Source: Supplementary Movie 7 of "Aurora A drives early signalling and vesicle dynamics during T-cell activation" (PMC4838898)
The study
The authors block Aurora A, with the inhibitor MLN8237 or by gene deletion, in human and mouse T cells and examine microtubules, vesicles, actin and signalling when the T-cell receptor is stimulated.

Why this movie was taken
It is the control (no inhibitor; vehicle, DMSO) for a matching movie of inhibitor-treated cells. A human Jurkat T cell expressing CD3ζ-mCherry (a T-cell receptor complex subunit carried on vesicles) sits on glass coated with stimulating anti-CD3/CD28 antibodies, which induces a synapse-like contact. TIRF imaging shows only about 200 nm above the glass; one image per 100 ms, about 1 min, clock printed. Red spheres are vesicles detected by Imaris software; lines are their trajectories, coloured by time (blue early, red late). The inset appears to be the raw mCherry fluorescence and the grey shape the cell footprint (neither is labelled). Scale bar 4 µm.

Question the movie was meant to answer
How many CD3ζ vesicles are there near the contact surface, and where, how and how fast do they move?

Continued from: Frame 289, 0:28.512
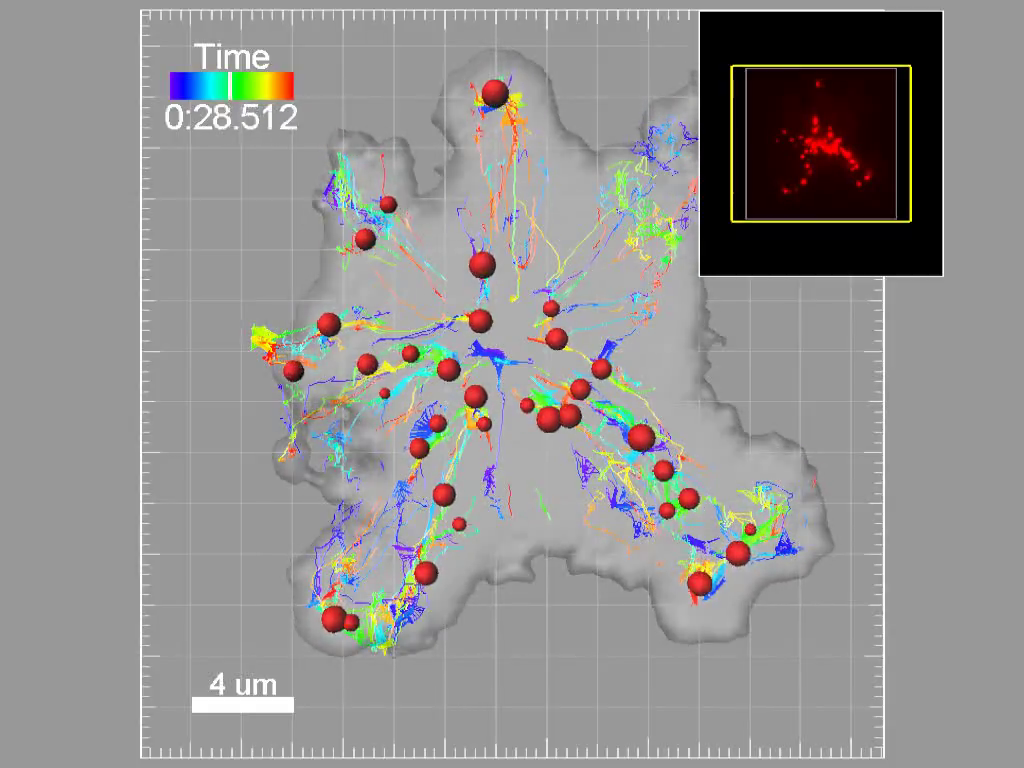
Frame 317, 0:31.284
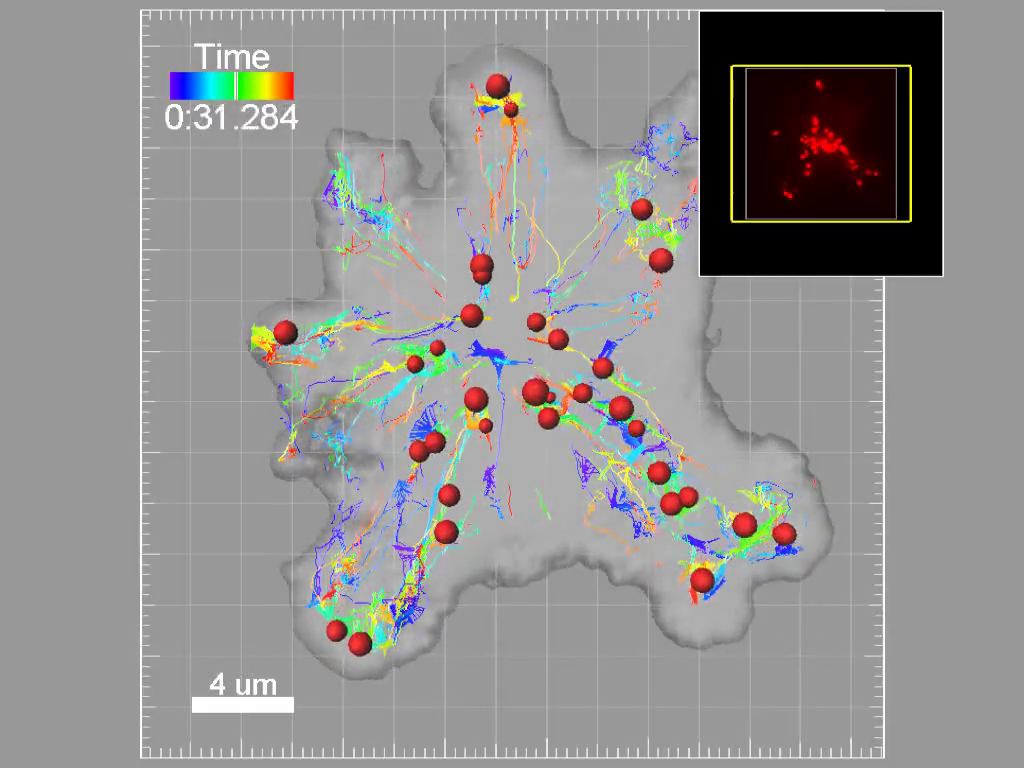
The cell is again sending CD3ζ vesicles quickly to its periphery. In the lower lobe, one moves slightly, then runs about 3 µm to the tip between 0:29.3 and 0:30.5 at roughly 2.5 µm/s and halts. Another covers about 2 µm into the broad arm's tip, leaving its neighbour behind, and a third runs about 1.4 µm out along the left-hand arm after 0:30.5. These bursts fit kinesin.

Inward, a vesicle near the centre travels about 2.7 µm, slowing from nearly 2 µm/s to below 1 µm/s. It passes a nearly stationary one, so a tethered vesicle need not block its neighbour, perhaps because they use separate microtubules.

The footprint bulges where vesicles reach the lower and left-hand tips. This could be protrusion, but if the outline is computed from CD3ζ signal, the vesicle alone could enlarge it; that also weakens the earlier retraction reading.

The smallest lobe loses its vesicles while two become detectable beside the inset, keeping the total near 33.

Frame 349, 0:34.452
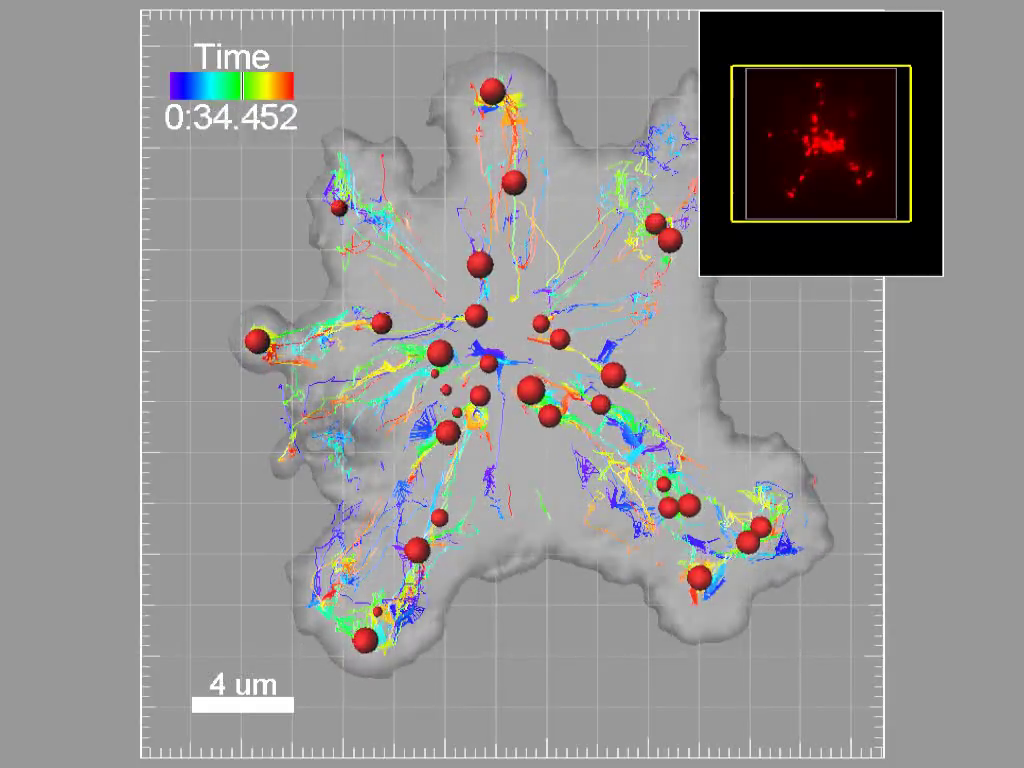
The cell is now pulling CD3ζ vesicles back from its periphery, with some outward traffic continuing. In the top lobe, one of two neighbours rests until about 0:33.3, then runs nearly 3 µm inward at roughly 2.4 µm/s, a dynein-like burst; its companion stays at the tip. In the broad arm, the vesicle that recently reached the tip appears to return about 1.5 µm by 0:32.5 and rejoin its neighbour, another likely reversal, so reaching the periphery need not mean delivery to the membrane.

Left of the centre, another travels about 1.3 µm inward and joins two spots, leaving one large detection and a small one; crowding remains likelier than fusion.

In the lower lobe, two vesicles shift about 1 µm outward almost together, probably by kinesin, though movement of a shared microtubule is possible. The left-arm vesicle creeps to its tip as the footprint bulges there again, so the signal-derived outline remains a concern.

Detections stay near 32, without net recruitment.

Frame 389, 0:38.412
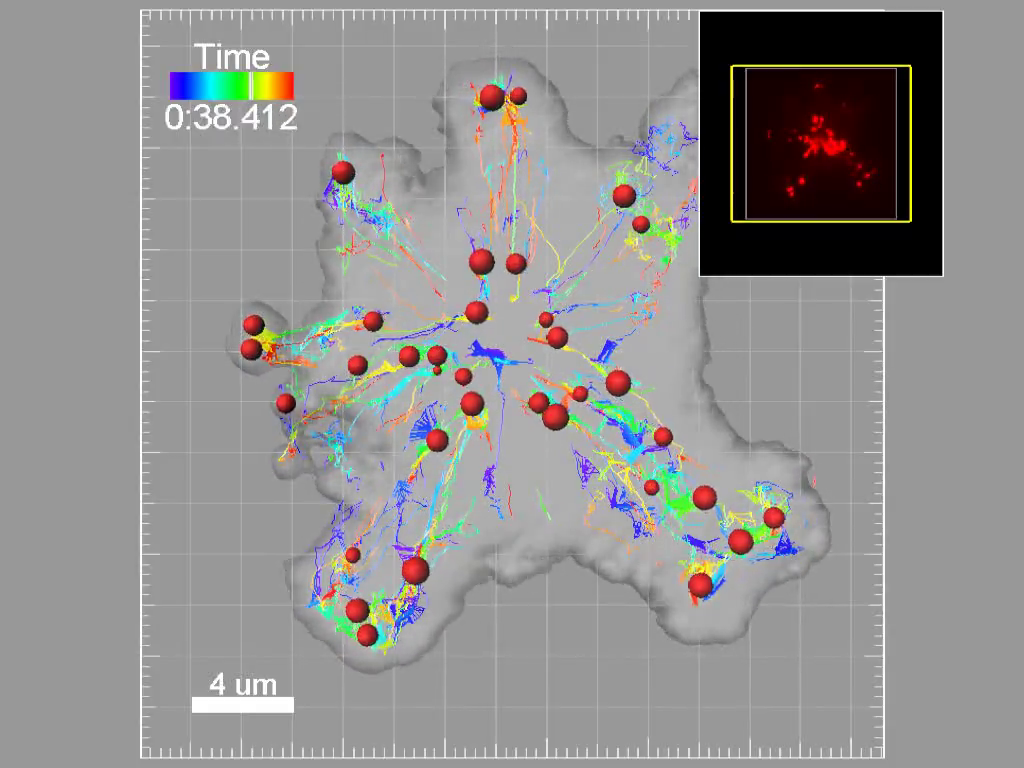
The cell completes one long dynein-like delivery and resupplies its smallest lobe. The CD3ζ vesicle that had left the top lobe's tip travels another 1.7 µm inward by 0:35.2 at about 2 µm/s, then slows below 1 µm/s near the centre. It shrinks, is undetected at 0:37.2 and reappears, probably dipping out of the evanescent field and back, so such a loss need not be fusion.

The smallest lobe, almost without detections since about 0:29, regains them: after a first vesicle at 0:34.5 a second becomes detectable at 0:35.2, and four are present at 0:37.0. They appear in place rather than arriving along visible spokes, so most probably descend from deeper cytoplasm; by 0:38.4 only the tip is occupied.

Outward, a vesicle in the lower lobe rests until about 0:36.4, moves roughly 1 µm and merges with its neighbour into one detection. Another, briefly visible between the two lower arms, is gone by 0:36.4, perhaps moving deeper.

Beside the centre, the large spot that formed last interval resolves into several, one shifting about 1 µm outward. This again favours crowding over fusion.

Detections rise slightly to about 35, partly because spots separate, so recruitment beyond the earlier level cannot be inferred.

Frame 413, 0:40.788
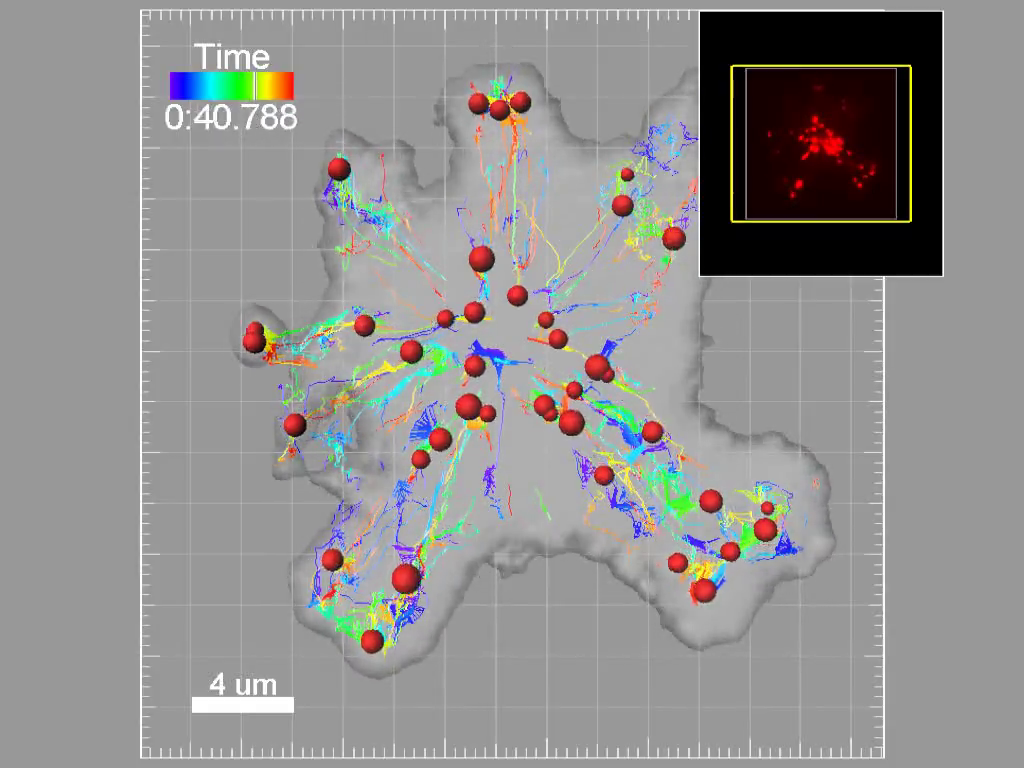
The cell is running dynein-like inward and probably kinesin-driven outward transport of CD3ζ along adjacent spokes. Just left of the centre, a vesicle leaves a neighbour that stays put and covers almost 3 µm inward after 0:39.2, slowing from about 2.5 to 1 µm/s. On the next spoke, another travels about 3 µm outward at a steady 1.3 µm/s, ending near where a peripheral vesicle had begun moving inward before being lost at 0:39.6; an identity switch is possible there.

Below the centre, a small vesicle appears to run about 2 µm outward past a nearly stationary one, strengthening the case that tethered cargo need not block traffic. The vesicle from the top lobe keeps creeping inward at about 0.5 µm/s, so its brief loss earlier was not fusion.

Detections rise to about 40. Some reflect spots resolving, but vesicles also become detectable beside the inset and in the broad arm, suggesting arrivals from deeper cytoplasm; sustained recruitment is not shown.

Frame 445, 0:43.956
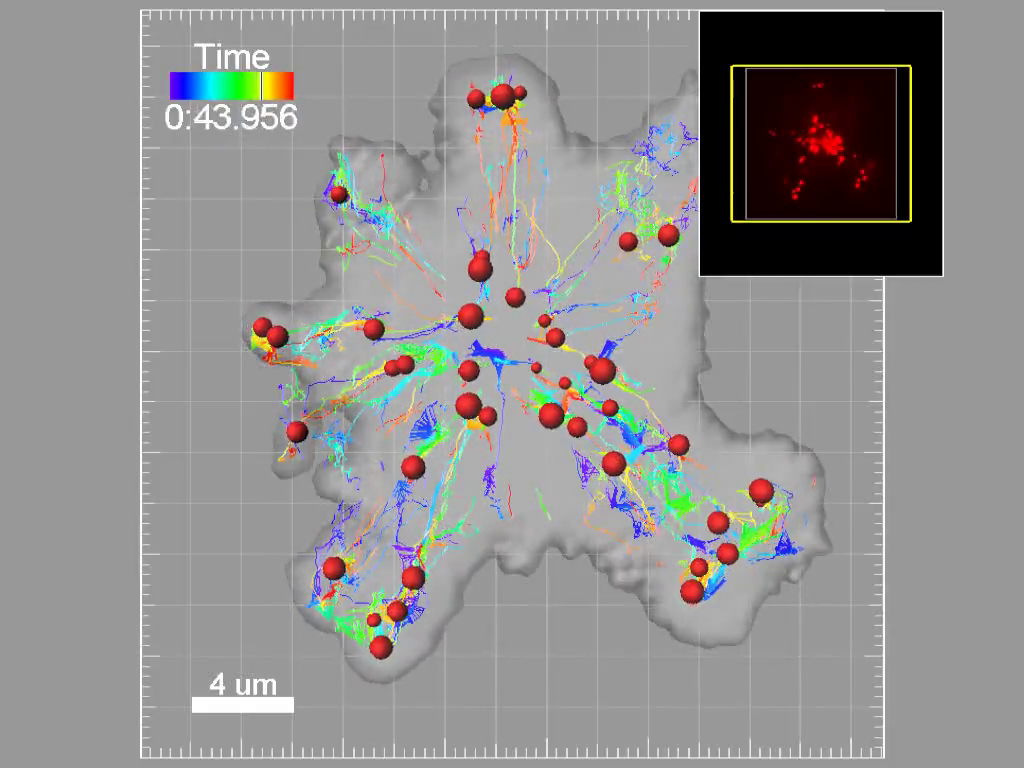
The cell makes another fast, dynein-like delivery. Beside the inset, a CD3ζ vesicle rests until about 0:41.2, then runs nearly 4 µm inward by 0:42.8, reaching roughly 3 µm/s before slowing near the centre. It is undetected by 0:43.6, perhaps having moved deeper. In the smallest lobe, another vesicle moves about 1.3 µm inward and its detected spot shrinks, also consistent with lifting from the glass.

In the lower lobe, a large spot resolves into several vesicles, some moving 1–2 µm to the tip by 0:42.4. One then appears to return about 1 µm, possibly another motor reversal, though crowding leaves its identity uncertain. Left of the centre, the recently arrived vesicle merges into one large detection.

The left-hand tip's outline withdraws as its vesicles shift inward, again suggesting the footprint follows the signal. Detections hold near forty, with small spots appearing beside the centre, so the recent recovery persists but merely restores the starting level.

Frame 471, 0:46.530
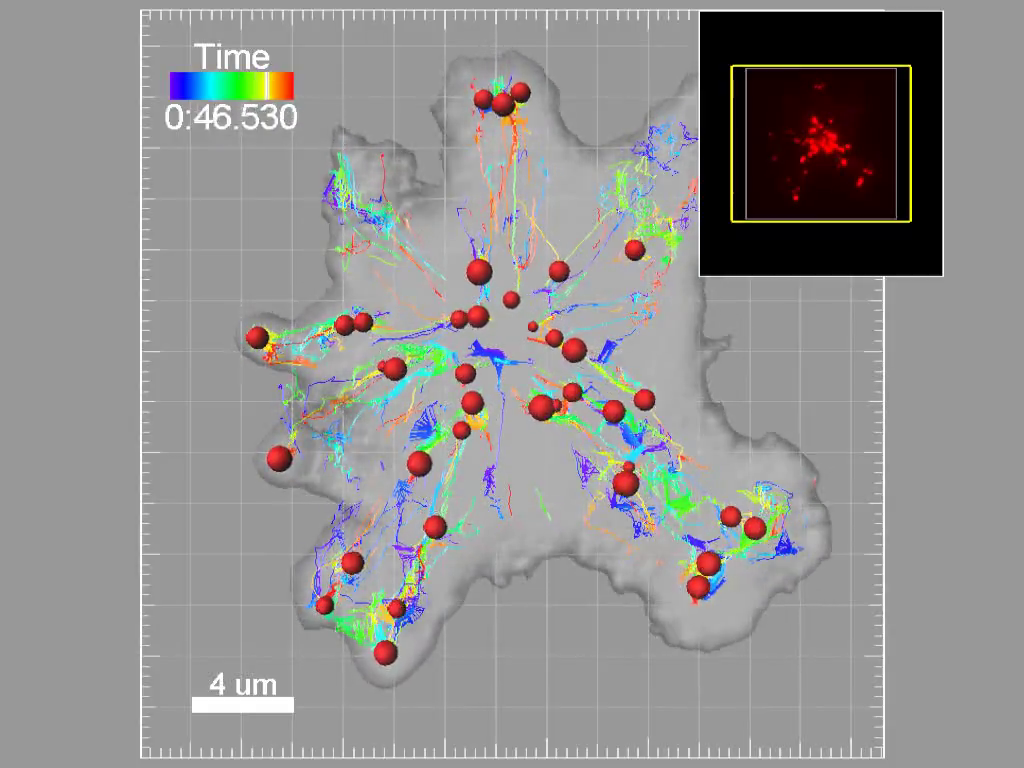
The cell is moving neighbouring CD3ζ vesicles in opposite directions along what looks like one spoke. Beside the centre, toward the broad arm, a large spot resolves into two by 0:44.4. One steps out and partly back, and both nearly rest until about 0:45.9; they then separate to over 3 µm apart, one creeping centreward and the other moving about 1.3 µm outward in 0.6 s. Opposing motors on overlapping vesicles fit better than movement of a shared microtubule, though fission remains possible.

Below the centre, a vesicle becomes detectable at 0:44.7 and travels nearly 2 µm inward at about 1 µm/s, a dynein-like approach to the central cluster. Another drifts about 1.2 µm into the left-hand side's lower protrusion, and the outline bulges with it, as before.

The smallest lobe's vesicle shifts slightly inward and is undetected by 0:45.1. Above the centre, a large one becomes detectable by 0:45.9, within 1 µm of where the fast vesicle from beside the inset was lost at about 0:43.2. It is probably the same vesicle returning to the glass, so that loss need not have been fusion. Detections stay at the high thirties to forty, so exchange with deeper cytoplasm probably continues without net accumulation.

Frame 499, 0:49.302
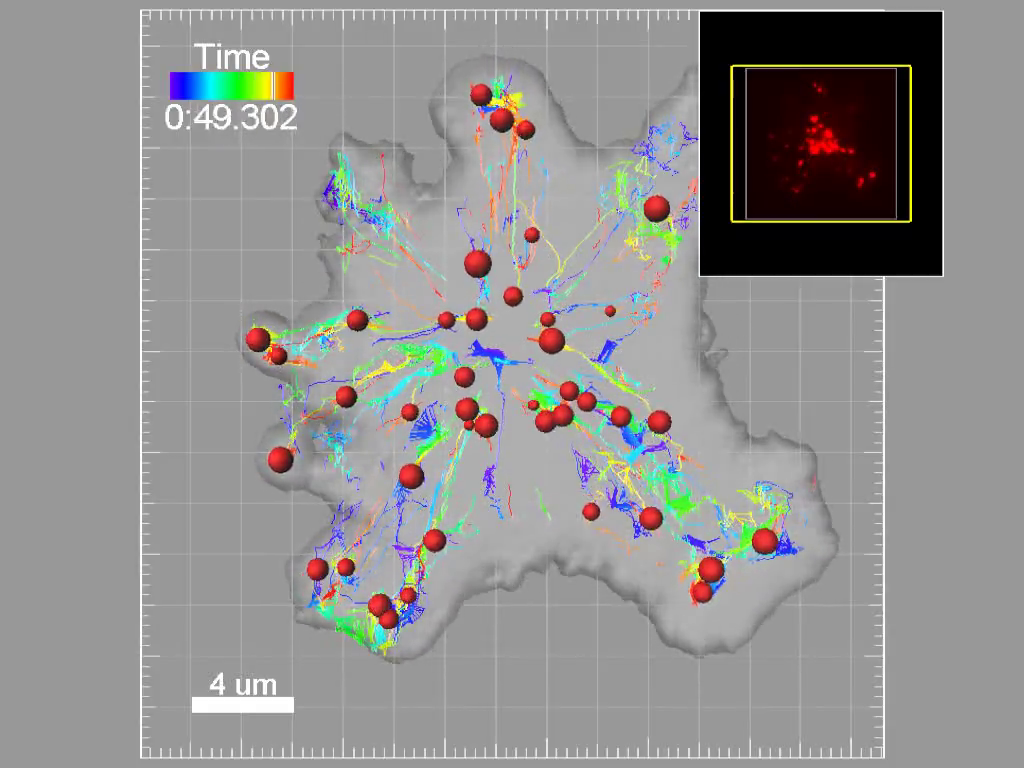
The cell is again running fast, probably kinesin-driven outward transport of CD3ζ. A vesicle above the centre travels about 3 µm toward the top lobe at roughly 2 µm/s and is lost by 0:48.3. If it is the one that came in from beside the inset, the cell has moved cargo from one lobe's spokes to another's by way of the centre. A smaller detection near its path at 0:49.3 could be the same vesicle returning toward the glass. In the broad arm, a large spot and a small companion resolve at about 0:46.7 and run some 2 µm outward one behind the other by 0:47.9, ending as one detection. Left of the centre, another moves outward about 1 µm in 0.6 s, then takes two seconds for the next micrometre, as if meeting tethers or opposing dynein.

Inward, a vesicle becomes detectable below the centre at 0:47.5 and covers about 2.5 µm in 1.2 s, a dynein-like approach to the central cluster. In the lower lobe, the tip vesicle retreats about 1.3 µm at only 0.5 µm/s while the outline withdraws. This could be dynein or local retraction, given the signal-derived outline.

Detections return to about forty as clusters resolve, within the earlier range.

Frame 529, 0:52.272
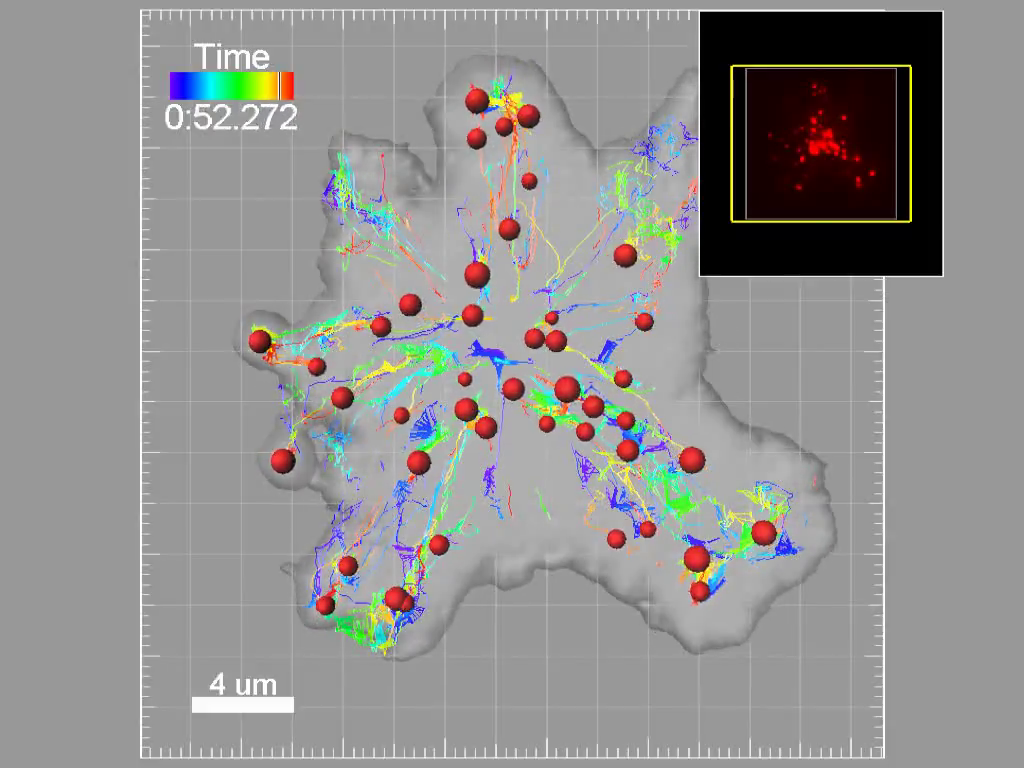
The cell is running two-way CD3ζ traffic in the top lobe. Above the centre, a vesicle emerges beside a large, nearly stationary one at about 0:49.9 and runs some 4 µm outward, reaching nearly 3 µm/s before slowing by 0:51.9. On a neighbouring spoke, another creeps outward, then speeds up after 0:51.9, while one leaves the tip cluster and covers about 2 µm inward in a second. Simultaneous opposite runs fit kinesin and dynein acting on separate cargo, not movement of the whole array.

Left of the centre, two vesicles rest until about 0:51, then approach each other, narrowing their gap from over 3 to about 1.4 µm. Beside the inset, the large vesicle moves inward at first near 2 µm/s, stops by 0:51.3 and drifts slightly back. In the broad arm, one steps 2 µm outward, mostly after 0:51.3.

Detections reach the low forties, partly as spots resolve, so net recruitment remains unsupported.

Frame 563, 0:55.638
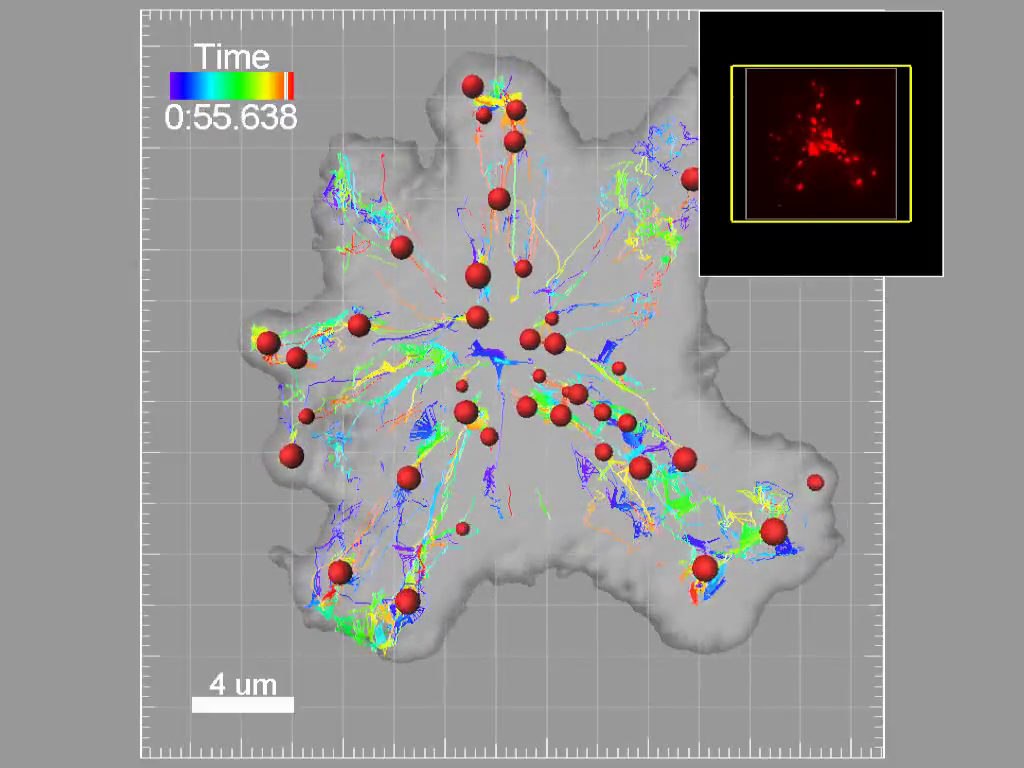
The cell continues running opposed CD3ζ traffic, now in three lobes. In the top lobe, the vesicle that had just sped up travels another 2.6 µm outward by 0:53.5 at about 2 µm/s, while the one leaving the tip passes it less than 1 µm to the side, moving inward at nearly 3 µm/s before slowing almost to rest above the centre. At the base of the smallest lobe, which had held almost none since about 0:45, one vesicle moves about 2 µm outward and is lost by 0:53.3, as another becomes detectable and moves about 1.5 µm inward past it. These crossings fit kinesin and dynein on neighbouring microtubules.

In the lower lobe, a small vesicle rests until about 0:53.7, then runs about 3 µm outward by 0:55.2, as another from the tip moves some 1.5 µm inward and merges with a neighbour's spot. Beside the inset, the large vesicle that had stalled restarts after about 0:53.4, covering nearly 4 µm outward in two bursts separated by a brief halt. Its earlier inward run therefore did not commit it to the centre; the motor balance probably switched.

Detections ease to about 39, partly through overlap, and one appears at the broad arm's tip, so exchange continues without net accumulation.

